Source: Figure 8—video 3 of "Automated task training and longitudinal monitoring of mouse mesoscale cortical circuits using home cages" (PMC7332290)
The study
Group-housed mice head-fix themselves in a home cage, where they are trained on a cued licking task while the dorsal cortex is imaged through a transcranial window. They must withhold licking, feel a vibration cue (time 0, 500 ms), wait out a delay (900 ms for the matching Figure 8 data), then lick for water.

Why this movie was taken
It is one of a set comparing trial outcomes in one mouse (8423, tetO-GCaMP6s x CaMK-tTA). Here GO=-4: go cue given, mouse licked during the delay, no water. It is an average of many trials, not one recording. Colour shows GCaMP6s dF/F (calcium-dependent fluorescence, corrected with blue reflectance); scale bar -6 to 12. The colour palette differs between the first and last frames (top is yellow, then dark red), so read values from the bar. Both hemispheres are shown; uniform dark blue outside them appears to be mask. Axes are pixels (64 x 64; window about 8.2 x 8.2 mm). Frames are 100 ms bins (maximum value), -2.5 to 2.5 s. A red bar at the top marks the cue.

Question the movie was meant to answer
How does cortical activity vary in space and time around the cue on early-lick trials?

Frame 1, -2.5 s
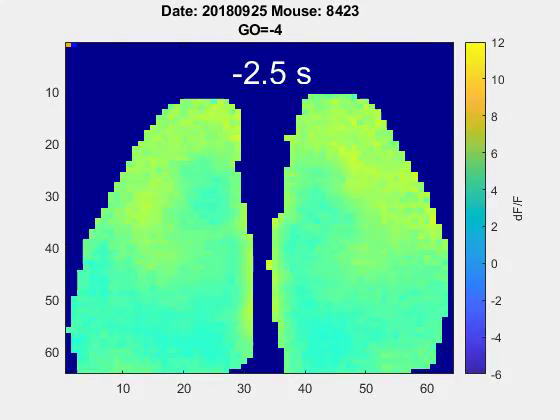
The system is the dorsal cortex of both hemispheres, with the tapering frontal end presumably pointing up. Its excitatory pyramidal neurons express GCaMP6s under the CaMK-tTA driver, so each pixel sums calcium from many cell bodies, dendrites and axons. The sensor rises quickly with spiking but decays over hundreds of milliseconds, so brief events will be smeared. In this task the vibration should drive somatosensory cortex. In other work on delayed licking, frontal motor areas, including anterolateral motor cortex, hold and release the lick plan (PMC8285666). The movie asks how this network behaves on trials when the mouse fails to wait.

At 2.5 s before the cue, the cortex shows modest, broad activity with no sharp focus. GCaMP signal is higher in frontal and anterolateral cortex, roughly motor and orofacial sensory territory, and lower in a central medial patch and across most of posterior cortex, toward visual areas. A thin strip along the posterior midline is an exception, as high as frontal cortex; it could be retrosplenial, but at the window's medial margin it may be partly vascular. The bar's palette does not fit the map here; read on the palette its mask implies, the signal is about 3 to 4 dF/F frontally and 2 posteriorly. A similar map opens the companion averages, including trials where the mouse correctly withholds, so it probably reflects a recurring state, perhaps ongoing movement or anticipation, not a signature of early licking. No behaviour is shown.

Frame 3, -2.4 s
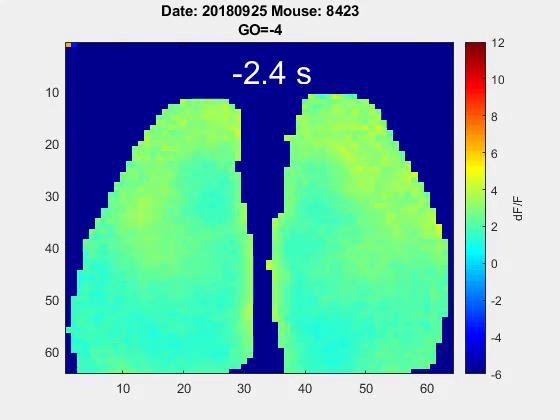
The cortex holds the same pre-cue state, with a slight easing of activity. GCaMP signal dips a little across frontal and anterolateral cortex of both hemispheres, while the quieter central medial and posterior territories keep their places in the pattern. No new focus appears and nothing spreads. A small, shared dip in 100 ms fits pyramidal cells firing slightly less while GCaMP6s calcium signal decays, probably from activity before the movie starts. One step this small could also be residual fluctuation in the trial average, so I would not call it a trend yet.

The bar now matches the map, so levels can be read: roughly 3 to 4 dF/F frontally and 1 to 2 posteriorly. The whole cortex therefore sits modestly above zero, though taking each bin's maximum would push values upward. With the vibration still 2.4 s away, this cannot be a response to the cue.

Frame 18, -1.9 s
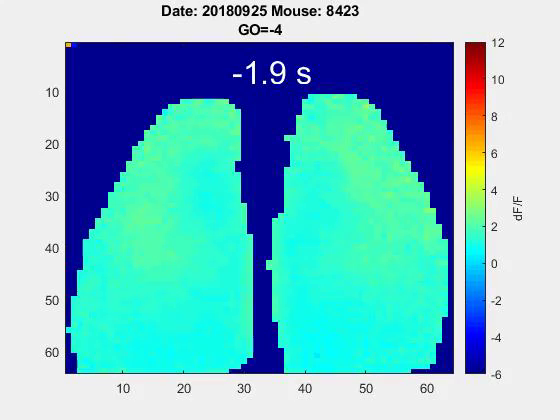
The dorsal cortex is quieting as a whole, so the small dip I hesitated over was the start of a real trend. GCaMP signal falls steadily for half a second in both hemispheres, from about 3 to 4 dF/F to about 2 in frontal and anterolateral cortex, and from 1 to 2 to nearer 1 posteriorly. The more active territories lose more, so regional contrast flattens without activity moving elsewhere.

This smooth, shared decline fits pyramidal cells firing less while GCaMP6s calcium signal decays. The cue follows a required no-lick period, so averaged trials may share a fading of earlier licking or movement, with orofacial sensorimotor cortex quieting strongly; falling arousal or imperfectly corrected blood signal could also contribute.

The strip along the posterior midline falls at least as much as frontal cortex, from about 3 to just under 2, yet still stands above the cortex beside it. A swing that large in so narrow a margin suits a vascular contribution, though retrosplenial firing could do the same.

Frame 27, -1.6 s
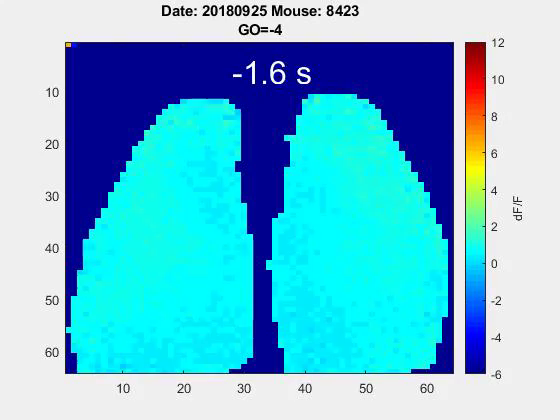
The cortex keeps quieting, and faster than before: averaged over both hemispheres, GCaMP signal falls about 0.8 dF/F in 0.3 s, compared with about 0.9 in the previous half second. Frontal and anterolateral signal drops from about 2 to roughly 1 dF/F on both sides, and posterior and medial territories reach about 0.5 to 0.7, so most of the regional map flattens. Posterior cortex gets there first, followed by the central medial patch, but both started lower, so this order need not mean a travelling wave. Only a faint frontal and anterolateral excess is left of the earlier pattern.

A passively decaying GCaMP6s signal would slow as it fell. This one steepens, so pyramidal firing is probably still dropping, or different trials quiet at different moments and join the average one after another. Near zero means near the chosen baseline, not silent neurons. The shared decline still fits the mice becoming still before the cue, though licking is not shown.

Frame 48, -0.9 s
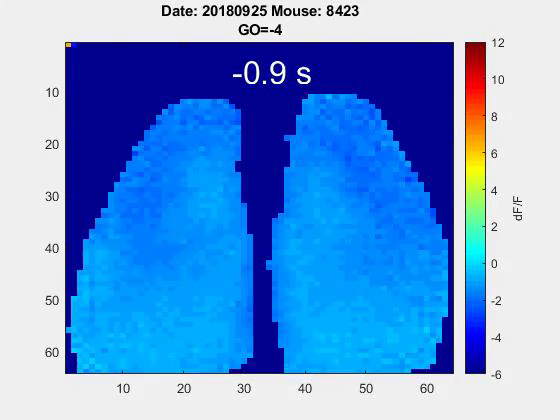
The cortex quiets steadily past its reference level, at nearly 3 dF/F per second averaged over both hemispheres. GCaMP signal crosses zero around -1.5 to -1.3 s almost everywhere, then reaches about -1.5 to -1.8 dF/F in frontal and anterolateral cortex and about -0.7 to -1.1 in posterior cortex and the central medial patch. The posterior midline strip, once raised, is also relatively low.

The map now looks like the inverse of the opening one, but this follows from the reference. Each area is evidently measured against its own average over the 2.5 s before the cue, because all areas average almost the same value, about 0.1, over that period. An area with a large fall must then start high and end low. So frontal and anterolateral cortex quiet most; nothing shows them inhibited below a resting state.

The companion averages of other outcomes show the same kind of fall, including trials on which the mouse correctly withholds, so it belongs to the approach to the cue and not to failing to wait. Fading movement or arousal is likely, and residual blood signal could contribute, especially at the midline. The nearly constant pace, without the levelling expected from sensor decay alone, suggests that firing kept declining or that mice became still at different times across trials.

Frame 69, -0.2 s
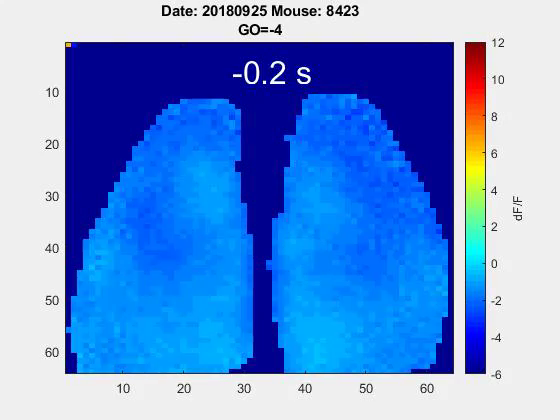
The cortex reaches the bottom of its pre-cue quieting and almost holds there. GCaMP signal bottoms near -0.5 s, at about -2 to -2.5 dF/F in frontal, anterolateral and presumed limb cortex and -1 to -1.7 elsewhere. By -0.2 s it has lifted slightly, by 0.1 to 0.4, most along the lateral and anterolateral edges and in posterior cortex. The map persists on both sides, with the central medial patch among the least negative areas, especially in one hemisphere.

A near-plateau suggests pyramidal firing has become almost steady and GCaMP6s decay has caught up. This fits mice sitting still through the required no-lick period, although stillness is not shown. The depth of the trough depends on the baseline.

The same trough appears in the companion averages and is deepest, near -2.4 over the whole cortex against -1.7 here, when the mouse correctly withholds. So quiet before the cue is common to all outcomes. There is no large, shared premature motor ramp in these early-lick trials, but averaging could hide small or variably timed preparation.

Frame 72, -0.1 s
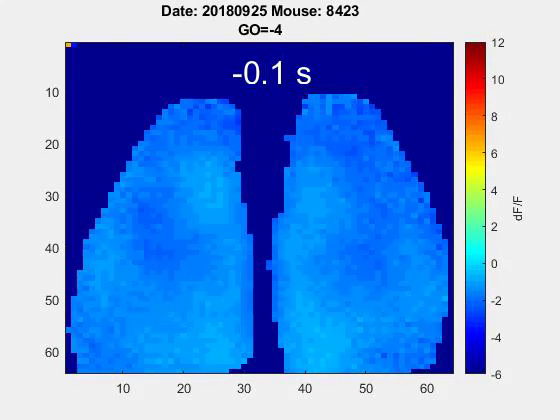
The cortex stays close to its pre-cue trough in this last bin before the vibration. GCaMP signal remains near -2 dF/F across frontal cortex and about -1 in the central medial patch and posteromedial cortex. Nearly steady calcium signal implies nearly steady pyramidal firing, so this quiet state is the level against which any cue response should be judged.

The anterolateral edge is a small exception. It has crept up by about 0.4 to 0.5 dF/F on both sides since the trough, roughly twice as much as the cortex medial to it. Companion averages of other outcomes show lifts there of up to about 0.3, so this could hint at orofacial preparation on some trials or simply anticipation of the cue; it is too small to count as a premature motor ramp.

The lateral margin is less negative than a patch roughly 2 mm from the midline in each hemisphere. By that distance, the patch is probably limb-related sensorimotor cortex rather than purely orofacial. That would fit general body stillness as well as withheld licking, although no landmarks or behaviour are shown to confirm it.

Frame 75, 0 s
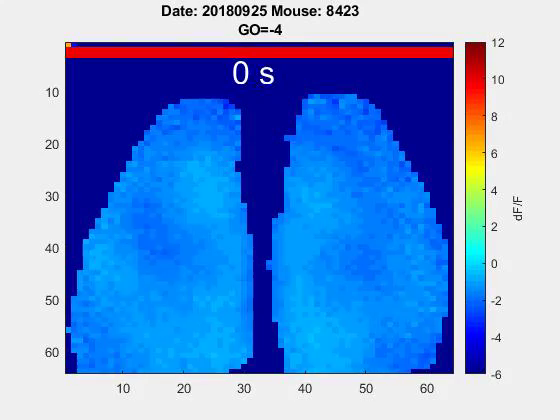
The vibration has just begun, and the cortex has not yet answered it with a distinct response. GCaMP signal is 0.1 to 0.3 dF/F less negative across much of both hemispheres, most at the anterolateral edges. The trough map is otherwise preserved, with the frontal tip lowest, near -2, and the presumed limb sensorimotor patches next, at about -1.5 to -1.8. A broad lift this small has no sensory focus and continues the slow recovery of the last few bins, so it need not be the start of a response.

This lack of a focus does not mean the vibration failed to reach cortex. In other work, tactile input reaches somatosensory cortex within tens of milliseconds, but GCaMP6s fluorescence takes roughly 100 ms or more to build, and this bin may cover only the first moments of the cue. A true sensory response may therefore be delayed in the calcium signal.

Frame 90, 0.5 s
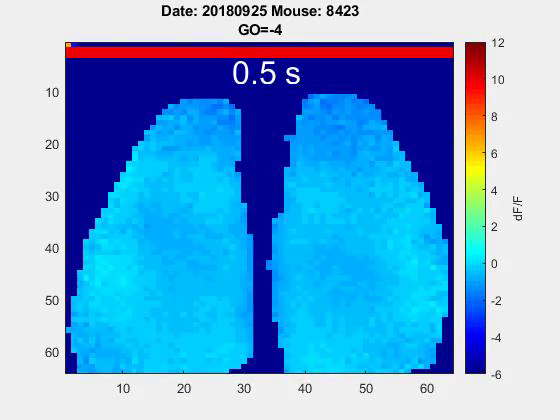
The cortex leaves its quiet state while the vibration plays, through a gradual, bilateral rise rather than a sharp sensory burst. GCaMP signal climbs from about -1 to -2 dF/F to roughly -1 to 0, pausing briefly between 0.3 and 0.4 s. The lateral and anterolateral edges gain most, about 1.1 to 1.3, and the lateral margin, over 3 mm from the midline, reaches about zero on both sides by 0.5 s. The presumed limb patches fill in but stay relatively low, and the frontal tip lags near -1.2.

Pyramidal firing has probably risen across much of cortex. The edge could receive whisker and face or secondary somatosensory input, or auditory drive if the vibration is audible; no landmarks decide this. A smaller rise along it also occurs in the companion average where the mouse correctly withholds, so part of it does not need a lick. Yet the whole cortex gains about 0.9 here, against 0.2 to 0.4 in the other outcomes. The extra rise is therefore linked to early-lick trials, probably movement, arousal or early licks blurred by averaging, though none are shown. No brisk focal response has appeared, and the lagging frontal tip gives no sign yet of strong lick-related drive there.

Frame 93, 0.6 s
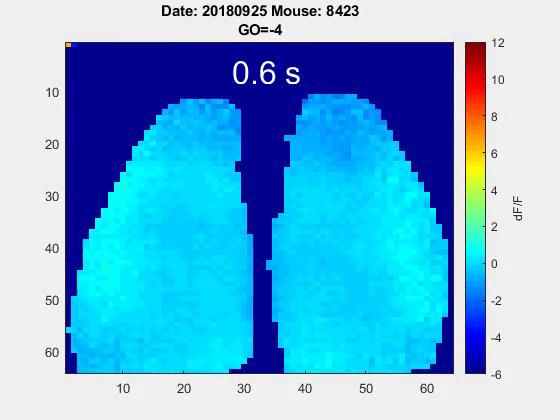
The cortex keeps activating as the vibration ends and the delay begins, and the rise quickens. GCaMP signal climbs by roughly 0.4 to 0.5 dF/F in this single bin over much of both hemispheres, faster than the average pace during the cue. The lateral and anterolateral edges move above zero, to about 0.3 to 0.7, and the presumed limb patches have merged with their surroundings. Medial frontal cortex also rises, by 0.3 to 0.4, but stays below zero, near -0.6 to -0.8, and lower in one hemisphere.

Continued growth without the cue suggests pyramidal firing is still rising, since sensor lag alone would not readily make the climb speed up. A step of about 0.2 to 0.3 also occurs here in each companion average, even when the mouse correctly withholds, so part of this bin is probably locked to the vibration, as a lagging cue response or a response to its end. The rest fits recruitment of face and mouth sensorimotor cortex along the anterolateral edge, probably as licking is prepared or begins on some trials; no licks are shown. The frontal lag argues against a climb led by medial frontal cortex.

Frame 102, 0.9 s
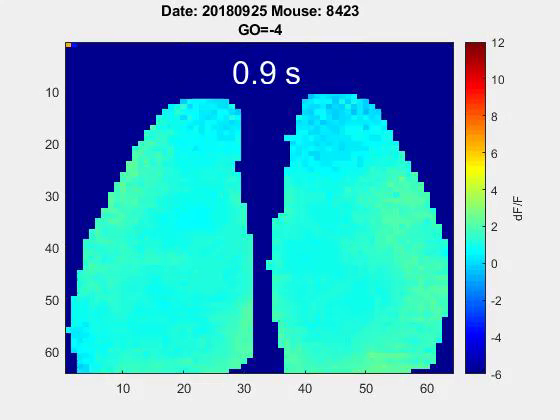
The cortex activates broadly during the delay, when these mice should be holding still but at some point lick. GCaMP signal climbs about 1.2 to 1.7 dF/F in most areas in 0.3 s, fastest in the first 0.1 s, taking most of both hemispheres from around zero to about 1 and the lateral and anterolateral edges to about 2. In one hemisphere the strongest lateral signal shifts forward to the anterolateral edge, while in the other it stays spread along the margin.

This climb is what most clearly separates early-lick trials so far: over the same interval the companion averages gain 0.5 or less and all remain below zero. A response to the vibration alone therefore cannot explain it. It fits face and mouth sensorimotor cortex preparing or executing licks, which fall at different times across trials and so average into a smooth ramp. In a related task, orofacial motor cortex is likewise more active on early-lick than on correctly delayed trials, and inactivating it reduces early licks (PMC8285666).

The breadth of the rise suggests general movement or arousal as well. The posterior midline strip gains most, about 2 dF/F, so retrosplenial firing or vascular signal may join in. The frontal tip rises with the rest but remains lowest, near 0 to 0.5, so it still shows no lead.

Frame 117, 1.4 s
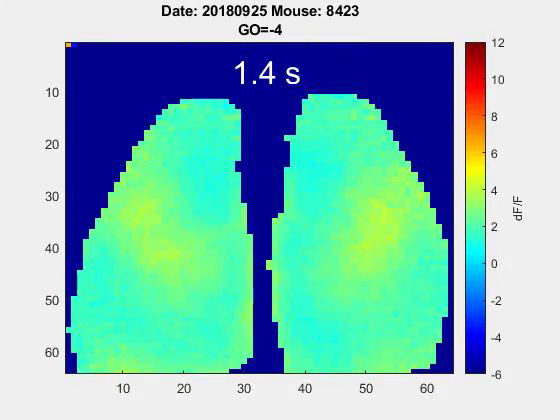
The cortex changes from a diffuse ramp to a focused, bilateral sensorimotor pattern late in the delay. GCaMP signal rises to about 2 dF/F across much of both hemispheres by 1.2 s, then mostly levels off, while paired patches 2 to 2.6 mm from the midline emerge by 1.1 s and reach about 3.5 to 4. In one hemisphere the patch arcs from anterolateral cortex back toward the midline.

This focus appears some 0.6 s after vibration offset, too late for a simple touch response. Similar patches appear in the companion averages of other licked trials, only later, in step with their allowed lick time, and are absent when the mouse correctly withholds. They therefore travel with the lick, probably combining licking, body movement and the sensation they produce, though none is shown. These trials earn no water, so reward consumption cannot explain the patches.

The peak has moved inward from the lateral margin toward limb or face sensorimotor territory that quieted strongly before the cue. The frontal tip catches up to about 2, leaving medial frontal cortex just behind it lowest, near 1.3 to 1.6, and it rises late enough to suggest following rather than initiating.

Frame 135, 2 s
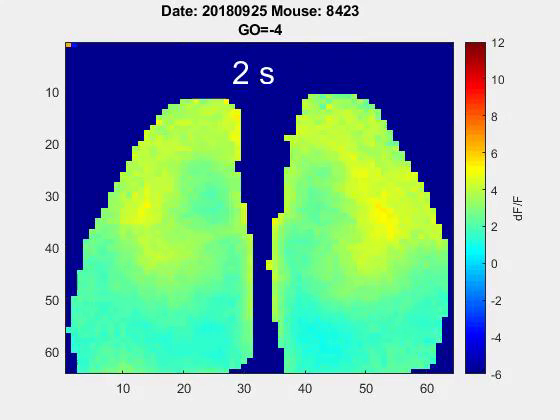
The cortex becomes more strongly graded from front to back after the nominal delay ends: frontal and anterolateral areas become more active while posterior cortex stays almost level. GCaMP signal over the frontal tip rises slowly from about 2 dF/F, then faster after 1.7 s to nearly 4 on both sides. The peaks of the paired sensorimotor foci grow to about 5, stronger in one hemisphere, and spread forward. Posterior cortex holds near 2, and only its rearmost part eases, by about 0.4 to roughly 1.8.

Rising arousal or blood signal alone would be expected to lift posterior cortex too, so a regional increase in orofacial sensorimotor firing is likely, probably from licking that continues. A reaction to missing water is a weaker explanation, because frontal cortex climbs at this stage on rewarded companion trials as well. Licking is not shown. The late frontal surge again follows rather than leads the lateral rise.

The map now closely resembles the one at -2.5 s, supporting a recurring movement-related state. The medial frontal low shrinks to an island near 2.5, yet even the cortex around it gains more than 1 dF/F, so it joins the rise late rather than standing apart.

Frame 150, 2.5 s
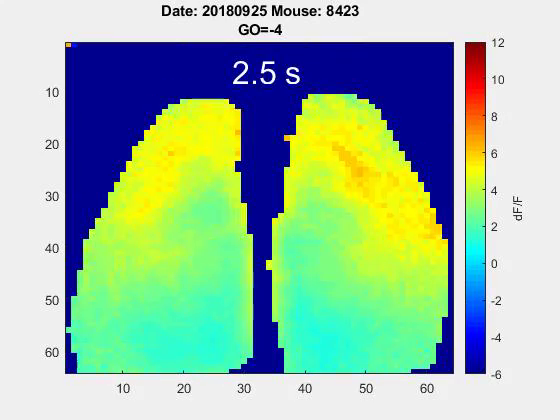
The cortex adds its strongest activity in front of the paired sensorimotor foci. GCaMP signal over frontal cortex climbs from about 4 to 5 dF/F on both sides, mostly by 2.3 s, then nearly levels off. In the stronger hemisphere an oblique band about 2 mm from the midline reaches 6. The earlier foci hold at about 4 to 5 instead of fading, the lateral margins gain 1 to 1.5, and posteromedial cortex stays just under 2.

Pyramidal firing has probably spread from body sensorimotor cortex into orofacial and premotor areas, perhaps including anterolateral motor cortex, while the first areas stay active. A similar frontal arc, even stronger, forms at this time in the rewarded companion average, so missing water is not needed to explain it; continued licking is the simpler guess, though it is not shown. Coming so late, the arc looks more like ongoing action or outcome than the trigger of the early lick, though averaging blurs lick times.

The front of the medial frontal low fills in to about 4; only its rear stays low, near 3.

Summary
The dorsal cortex of this mouse goes from quiet to active in sequence, as read from GCaMP6s in pyramidal neurons averaged over early-lick trials. From -2.5 to -0.5 s, activity falls bilaterally, from about 3 to 4 dF/F frontally to -2 to -2.5, probably as earlier movement fades during the required no-lick period. It stays near this trough until the vibration at 0 s, apart from a slight creep, largest at the anterolateral edges. During the cue, signal rises gradually, most along the lateral and anterolateral edges, with the lateral margin reaching zero by 0.5 s. The climb quickens as the vibration stops, and by 0.9 s most cortex is near 1. Paired sensorimotor patches emerge around 1.1 s and reach 3.5 to 4 by 1.4 s. After the nominal delay ends, the patches persist, frontal and anterolateral cortex rises to about 5 by 2.5 s, and posterior cortex stays near 2. The late pattern fits orofacial and body movement with its sensory feedback, but neither licking nor movement is shown, and GCaMP6s decay and trial averaging blur event timing.

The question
The movie answers the question well for the average sequence: bilateral decline and trough (-2.5 to 0 s), gradual rise led by the lateral edges (0 to 0.9 s), focused sensorimotor activity (1.1 to 1.4 s), then a frontal and anterolateral surge (1.7 to 2.5 s). Companion averages show what is specific. The decline and trough occur in every outcome. The strong climb during the cue and delay belongs to early-lick trials: at 0.9 s the whole cortex averages about 1.3, against -0.7 on hits, -0.6 on false alarms and -1.7 when the mouse correctly withholds. No large frontal build-up precedes the cue, and the frontal tip is still lowest at 0.9 s. The movie cannot show what triggers the early lick, because lick times vary and are not marked, and cue, movement and arousal signals overlap. In a related task, widespread delay activity largely followed anticipatory movements (PMC8285666). These are averages from one mouse, with trial numbers and variability not shown.

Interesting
1. The map at -2.5 s closely matches the one at 2.5 s. Its inversion before the cue is not separate evidence, because each area is evidently referenced to its own pre-cue average. The frontal and anterolateral areas that quiet most before the cue are, however, the ones most active at the end, so one movement-related network may be disengaging and re-engaging. Confidence is moderate. Regressing single-trial activity on face, body and lick video, with a fixed baseline, would test this.

2. The vibration evokes no brisk focal response, but the lateral edges rise, and a small step follows the vibration's end in every outcome, even when the mouse withholds. Secondary somatosensory, whisker or auditory input could add a cue-locked part to a larger movement-related climb. Confidence is moderate that part of it is cue-locked, low for the source. Passive vibration, sound-only controls and mapped sensory areas would separate these.

3. The paired sensorimotor patches appear in all the lick outcomes and not in correct withholding, earliest on early-lick trials, while the late frontal arc appears on early-lick and rewarded trials alike. The patches may report licking and body movement, and the arc sustained licking rather than missing water. Confidence is moderate for the patches, low for the arc. Lick-aligned rewarded and unrewarded trials would test it, with GFP-expressing mice checking for residual blood signal.

